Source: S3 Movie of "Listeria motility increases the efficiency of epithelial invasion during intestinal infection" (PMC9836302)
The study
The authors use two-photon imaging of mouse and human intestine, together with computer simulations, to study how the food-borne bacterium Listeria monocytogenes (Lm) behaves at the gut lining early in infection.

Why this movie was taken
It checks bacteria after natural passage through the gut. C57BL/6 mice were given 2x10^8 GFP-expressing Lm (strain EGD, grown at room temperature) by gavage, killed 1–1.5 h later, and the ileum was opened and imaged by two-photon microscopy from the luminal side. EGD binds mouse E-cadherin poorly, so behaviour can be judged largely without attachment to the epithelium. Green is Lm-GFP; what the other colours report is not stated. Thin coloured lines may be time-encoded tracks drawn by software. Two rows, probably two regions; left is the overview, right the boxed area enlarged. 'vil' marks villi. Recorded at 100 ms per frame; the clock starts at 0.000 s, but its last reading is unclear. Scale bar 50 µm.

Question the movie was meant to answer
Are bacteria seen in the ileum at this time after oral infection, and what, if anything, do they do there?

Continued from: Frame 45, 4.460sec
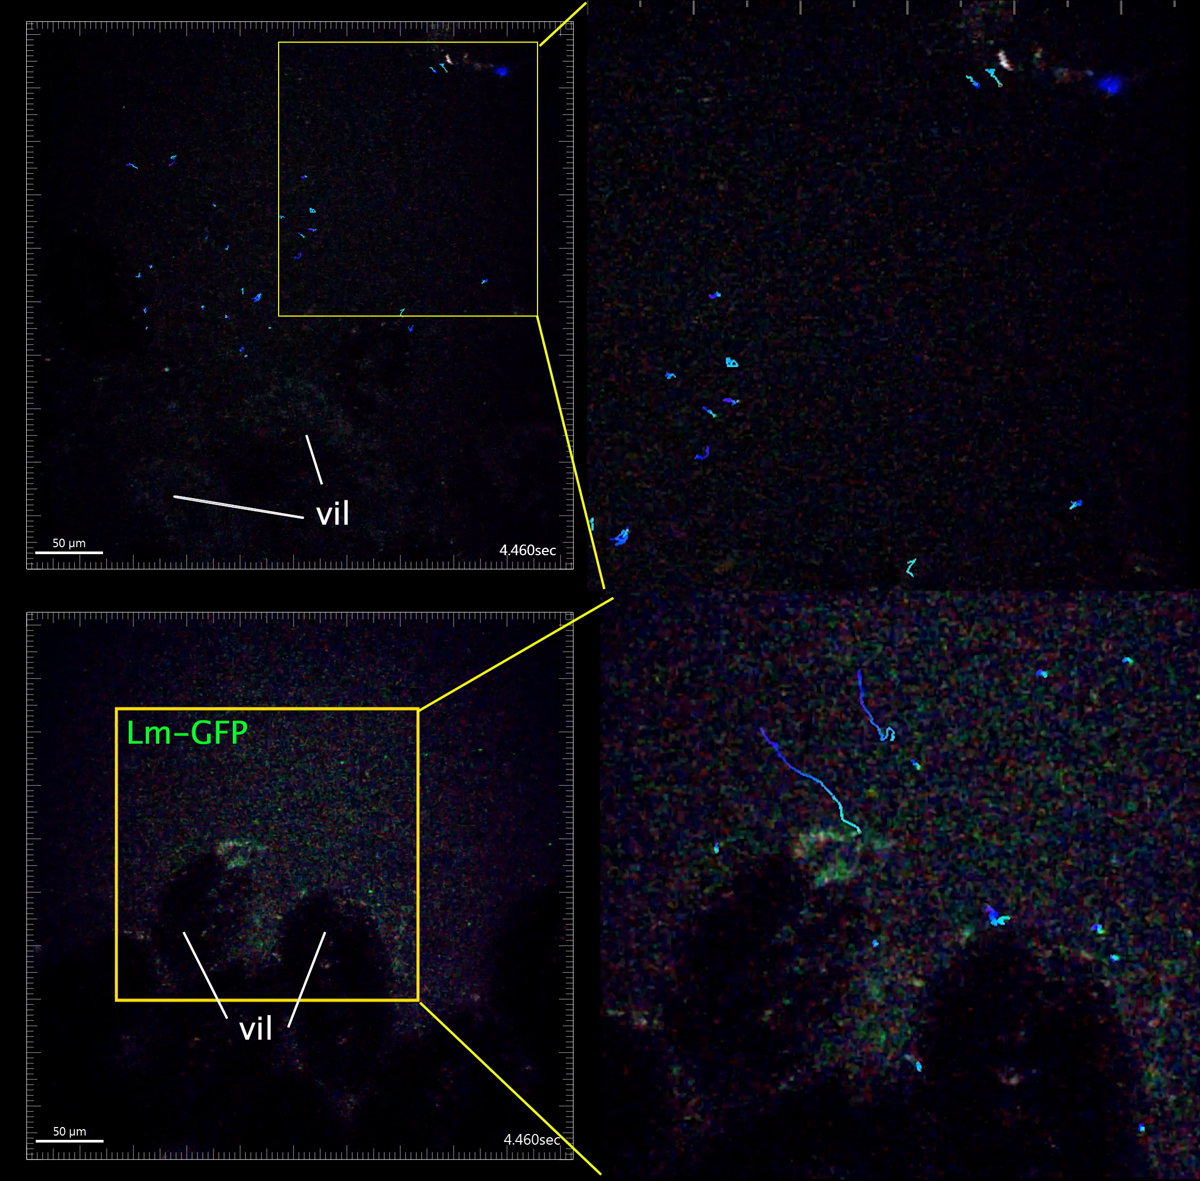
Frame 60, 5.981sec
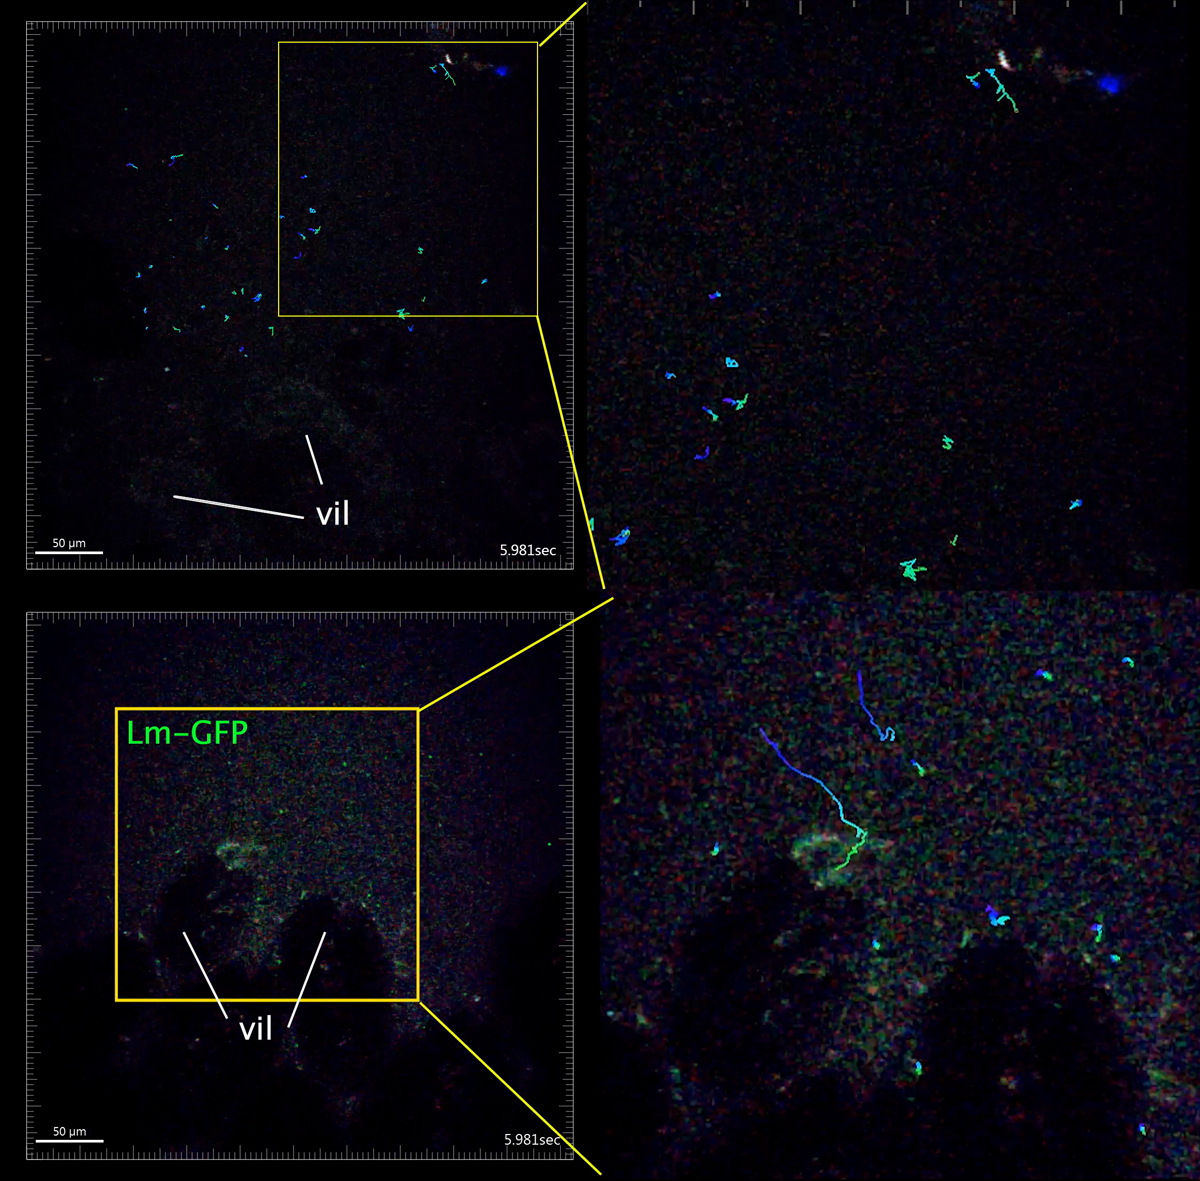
The remaining swimming *Listeria* in the second region probably lingers at the edge of the villus-tip patch, then turns toward the villus. Its path jitters within a few micrometres until about 5.3 s, then bends back through the patch and ends roughly 15 µm away. Flagellar reorientation against mucus or shed material could produce this pause and turn. However, about 10 µm of the advance comes in the last 0.3 s, well above the earlier 12 µm/s, and no distinct GFP spot can be separated from the patch, so the software may have linked to patch signal. Docking remains unshown. The other swimmer's path stays finished.

In the first region, one candidate beside the bright luminal material advances about 10 µm, mostly after 5 s, so my description of only local jitter there no longer covers every cell; brief swimming or local drift could explain it. Another path zigzags within about 8 µm, suggesting hindered motility or imprecise localisation, while most bacteria hold position and argue against shared flow.

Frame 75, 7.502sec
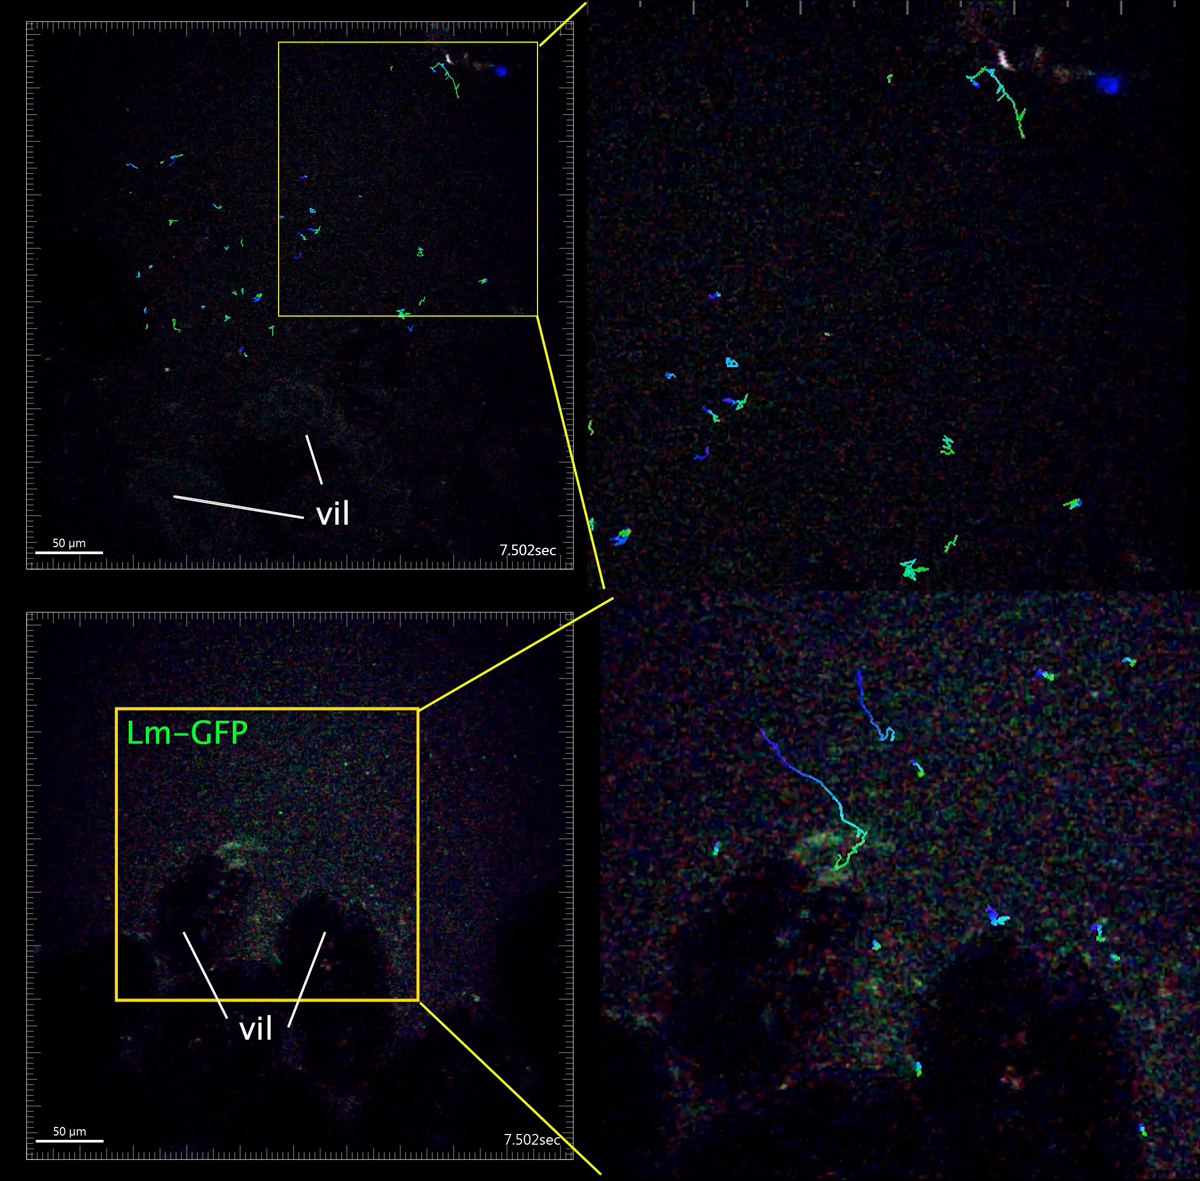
The swimming *Listeria* in the second region probably loses its forward progress once inside the villus-tip patch. By about 6.3 s its path folds back over a few micrometres, then barely changes through 7.5 s. Mucus or shed material could be holding it while its flagella still turn, but no separate GFP spot stands out from the patch. The tracker may be following patch signal, or the cell may have left focus. Ending at the villus therefore still does not show docking.

In the first region, the candidate beside the bright luminal material keeps moving away from it, gaining about 10 µm at an average of nearly 7 µm/s. A side spur about 6 µm long near 6.5 s is drawn and retraced within about 0.2 s, too abrupt for a real turn, so it is probably a localisation error and the underlying course is fairly steady. Slow flagellar swimming fits this. The stationary material and locally shuffling neighbours make shared flow less likely, though local drift remains possible. Several new short paths appear in the lumen there, probably from bacteria entering focus or newly linked noise, and none travels far.

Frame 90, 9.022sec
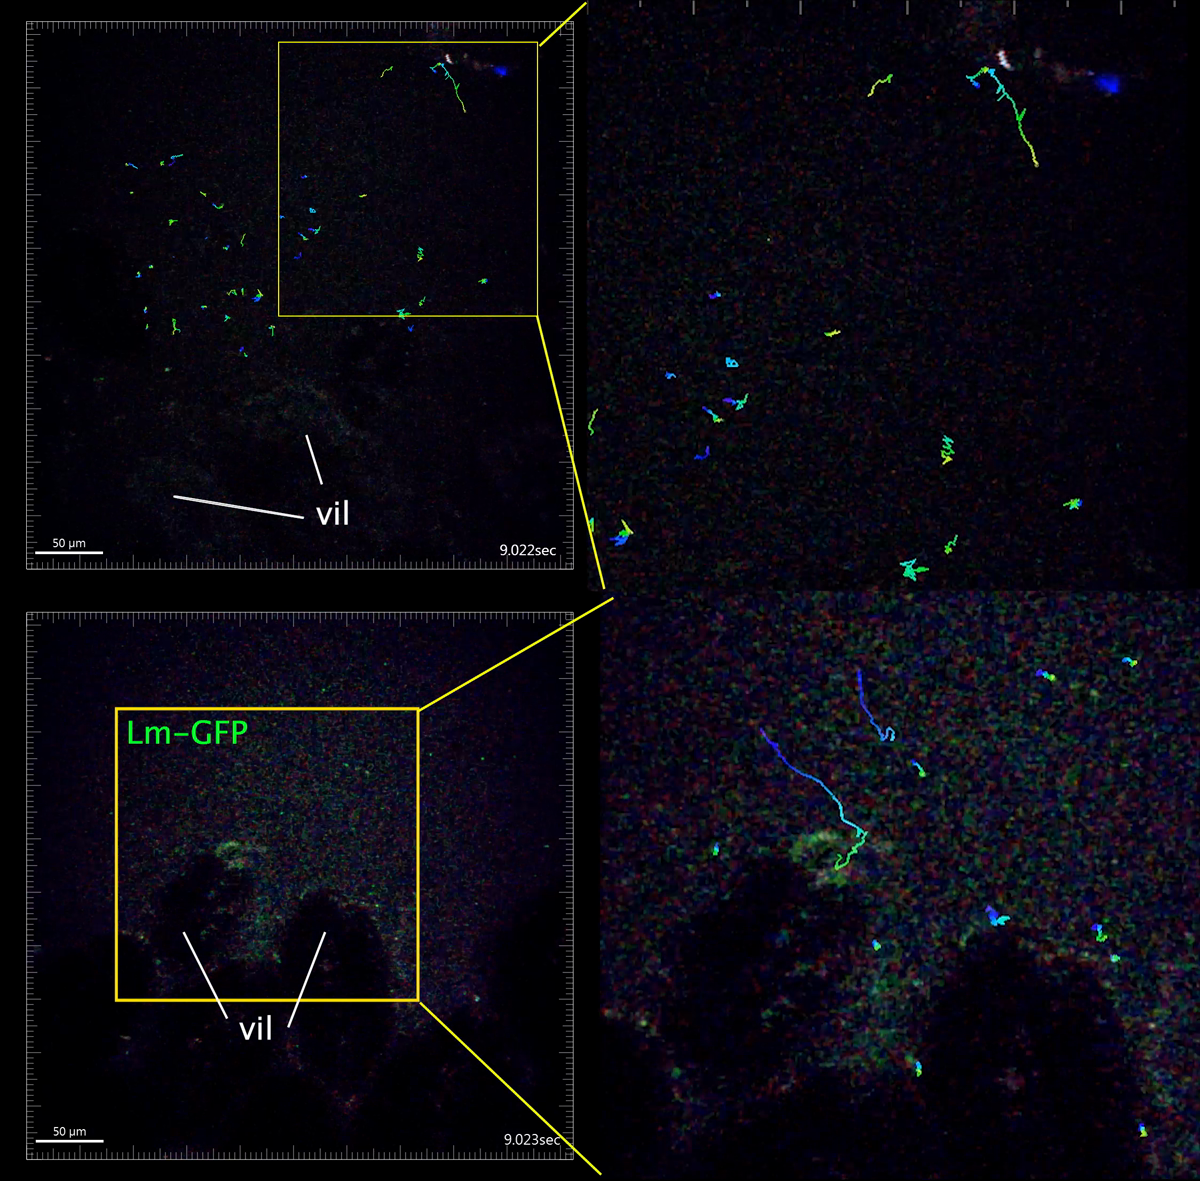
*Listeria* in the first region keep moving through the lumen, and the candidate leaving the bright luminal material now looks more like a swimmer. It advances another 10–11 µm along a nearly straight course, at about 7 µm/s, ending roughly 38 µm from where its path began. A second candidate, tens of micrometres from it in the lumen, covers about 8 µm on a diverging heading, mostly after 8.3 s, and stops gaining path by about 8.8 s. Different directions, with other cells still shuffling within a few micrometres, fit slow flagellar swimming better than one shared current, though local eddies remain possible.

In the second region no path gains more than about a micrometre and the villi stay still. The swimmer in the villus-tip patch is therefore probably no longer being tracked, so its lasting path does not show retention or docking. This also weakens my earlier readings of bacteria holding position: finished paths stay drawn, and only those still gaining short segments show cells that remain local.

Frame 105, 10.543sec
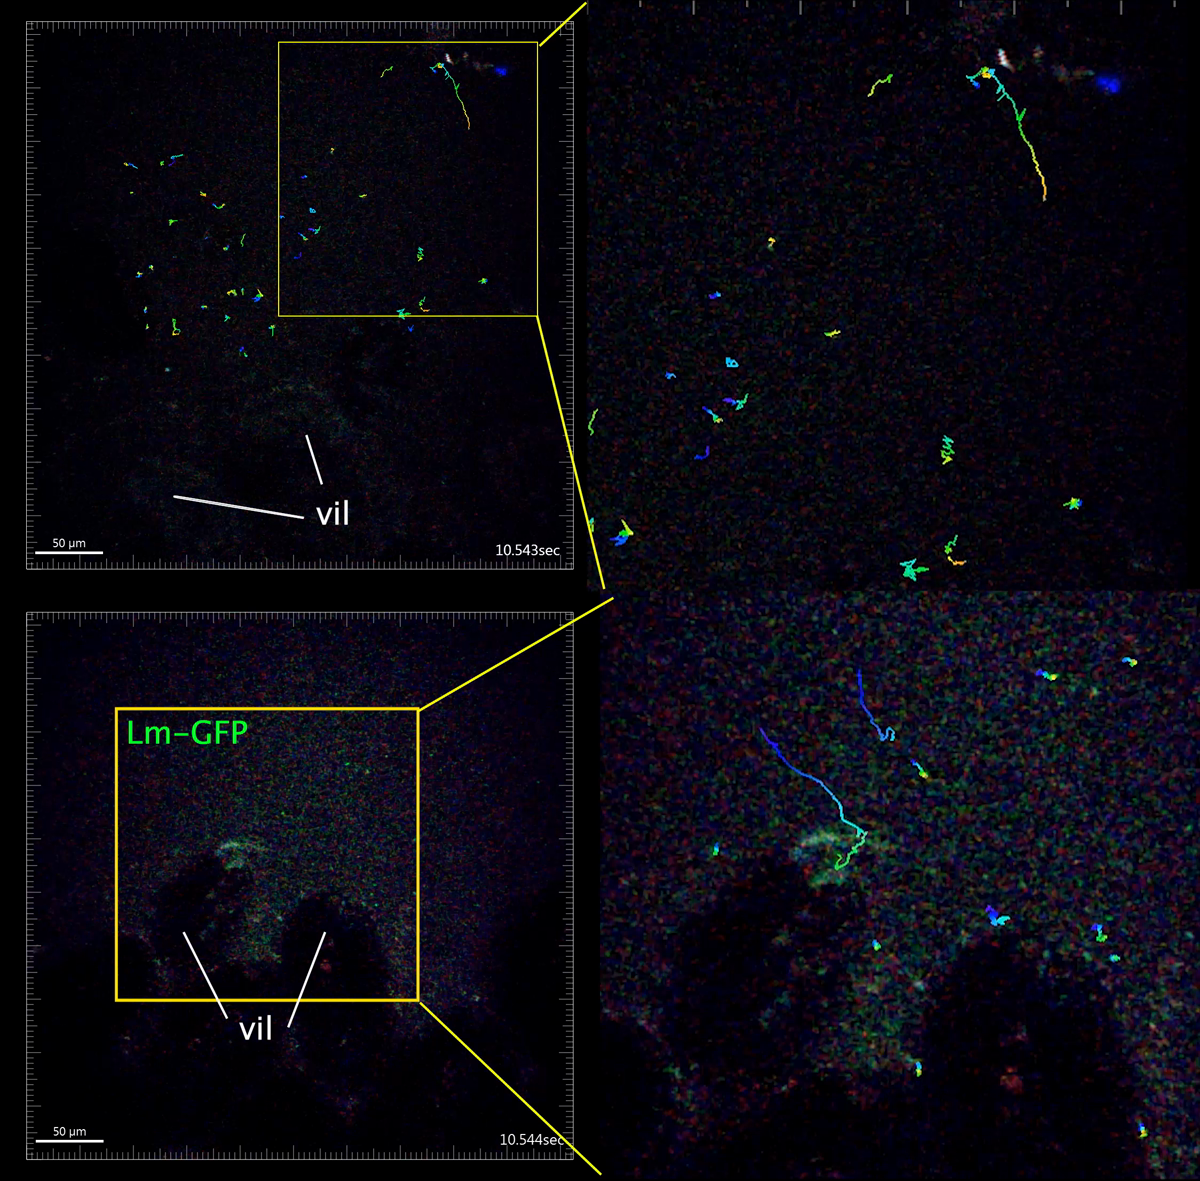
At least one object in the first region, probably a *Listeria*, keeps travelling steadily, the clearest sign there that some bacteria remain motile in the ileum. The cell leaving the bright luminal material advances another 12–13 µm on almost the same heading, without pausing, and ends roughly 50 µm from where its path began. Its speed of about 8 µm/s fits flagellar swimming slower than that of the two cells in the second region, possibly through viscous mucus. Unlike theirs, its leading dot cannot be told clearly from the software's own drawing, so GFP does not independently confirm it. Near its starting point a newly tracked candidate only shuffles locally, and another nearer the villi gains about 5 µm on a different heading, which argues against one shared current, though not local eddies. The second candidate from the last interval gains no more path, so its run is either over or out of focus.

In the second region, no path gains more than about a micrometre. Bacteria there that are still being followed are nearly stationary, either non-swimming or held in mucus. The path in the villus-tip patch stays unchanged, and no docking is visible.

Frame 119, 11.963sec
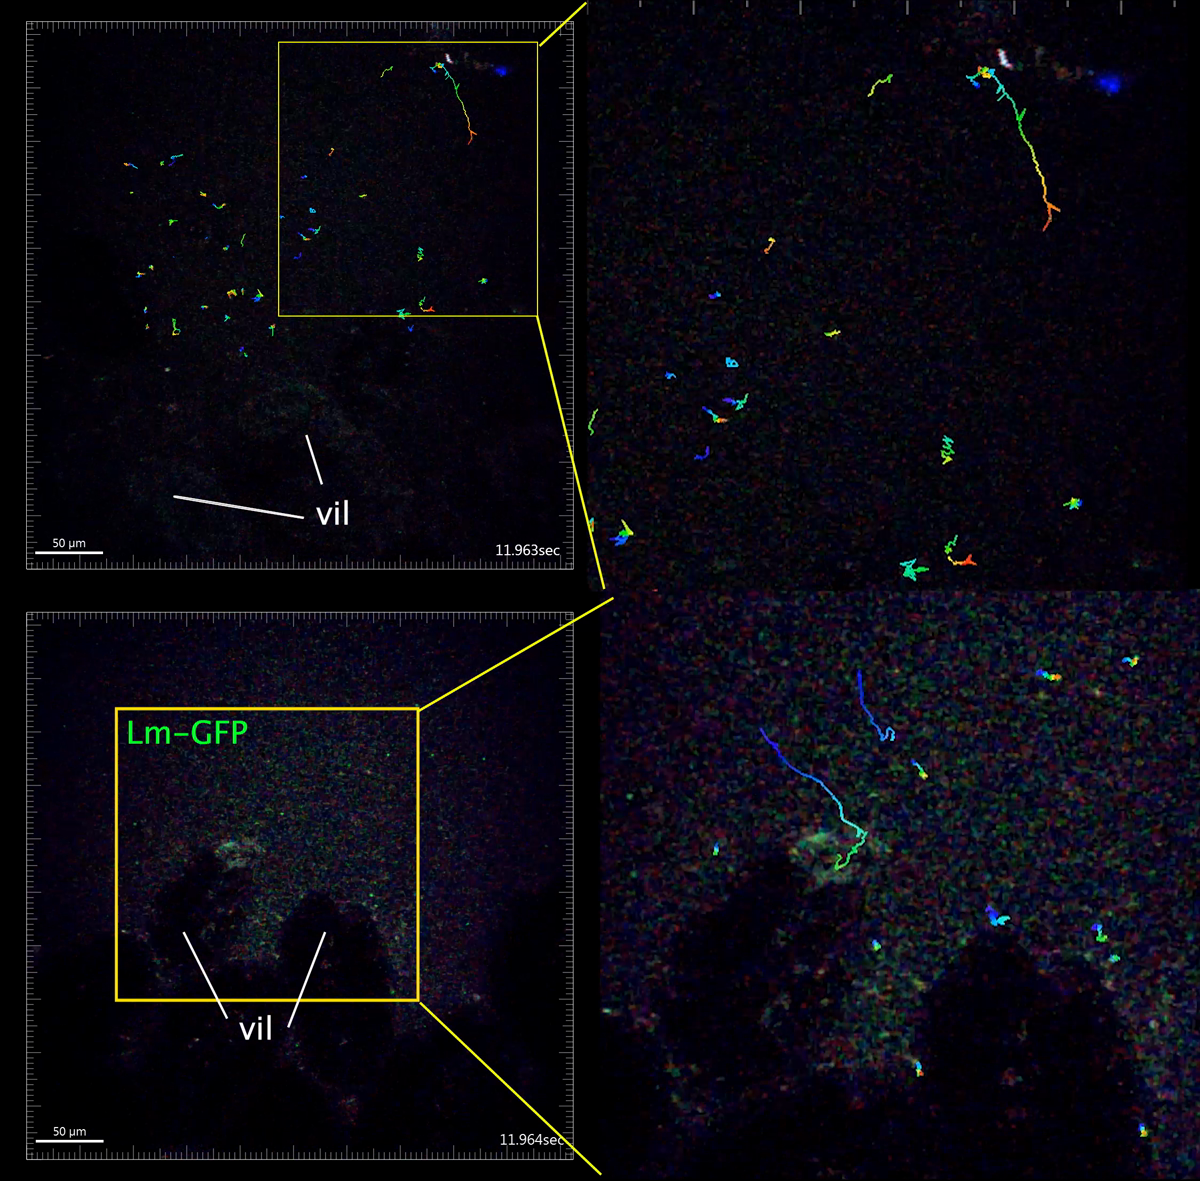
The steadiest swimming *Listeria* in the first region goes on for almost another second and then stops advancing. It gains about 7 µm by roughly 11.4 s, still at about 8 µm/s, and then stays in one place to the end, about 58 µm from where its path began. The cell may have snagged in mucus or stopped swimming, but half a second is too short to call it held.

The two side branches now on its path are probably not turns. One about 6 µm long near 10.75 s and one about 5 µm long near 11.55 s are each drawn in a single frame, and the leading dot is back on the main course in the next. A real excursion out and back would need roughly 50 µm/s, so mislinked noise explains them better than tumbling.

The candidate nearer the villi gains another 4–5 µm in a small zigzag, and another gains only 2–3 µm, so hindered or non-swimming cells still coexist with the swimmer.

In the second region, one luminal cell gains a micrometre or two. The villus-tip patch only flickers, and no bacterium visibly docks.

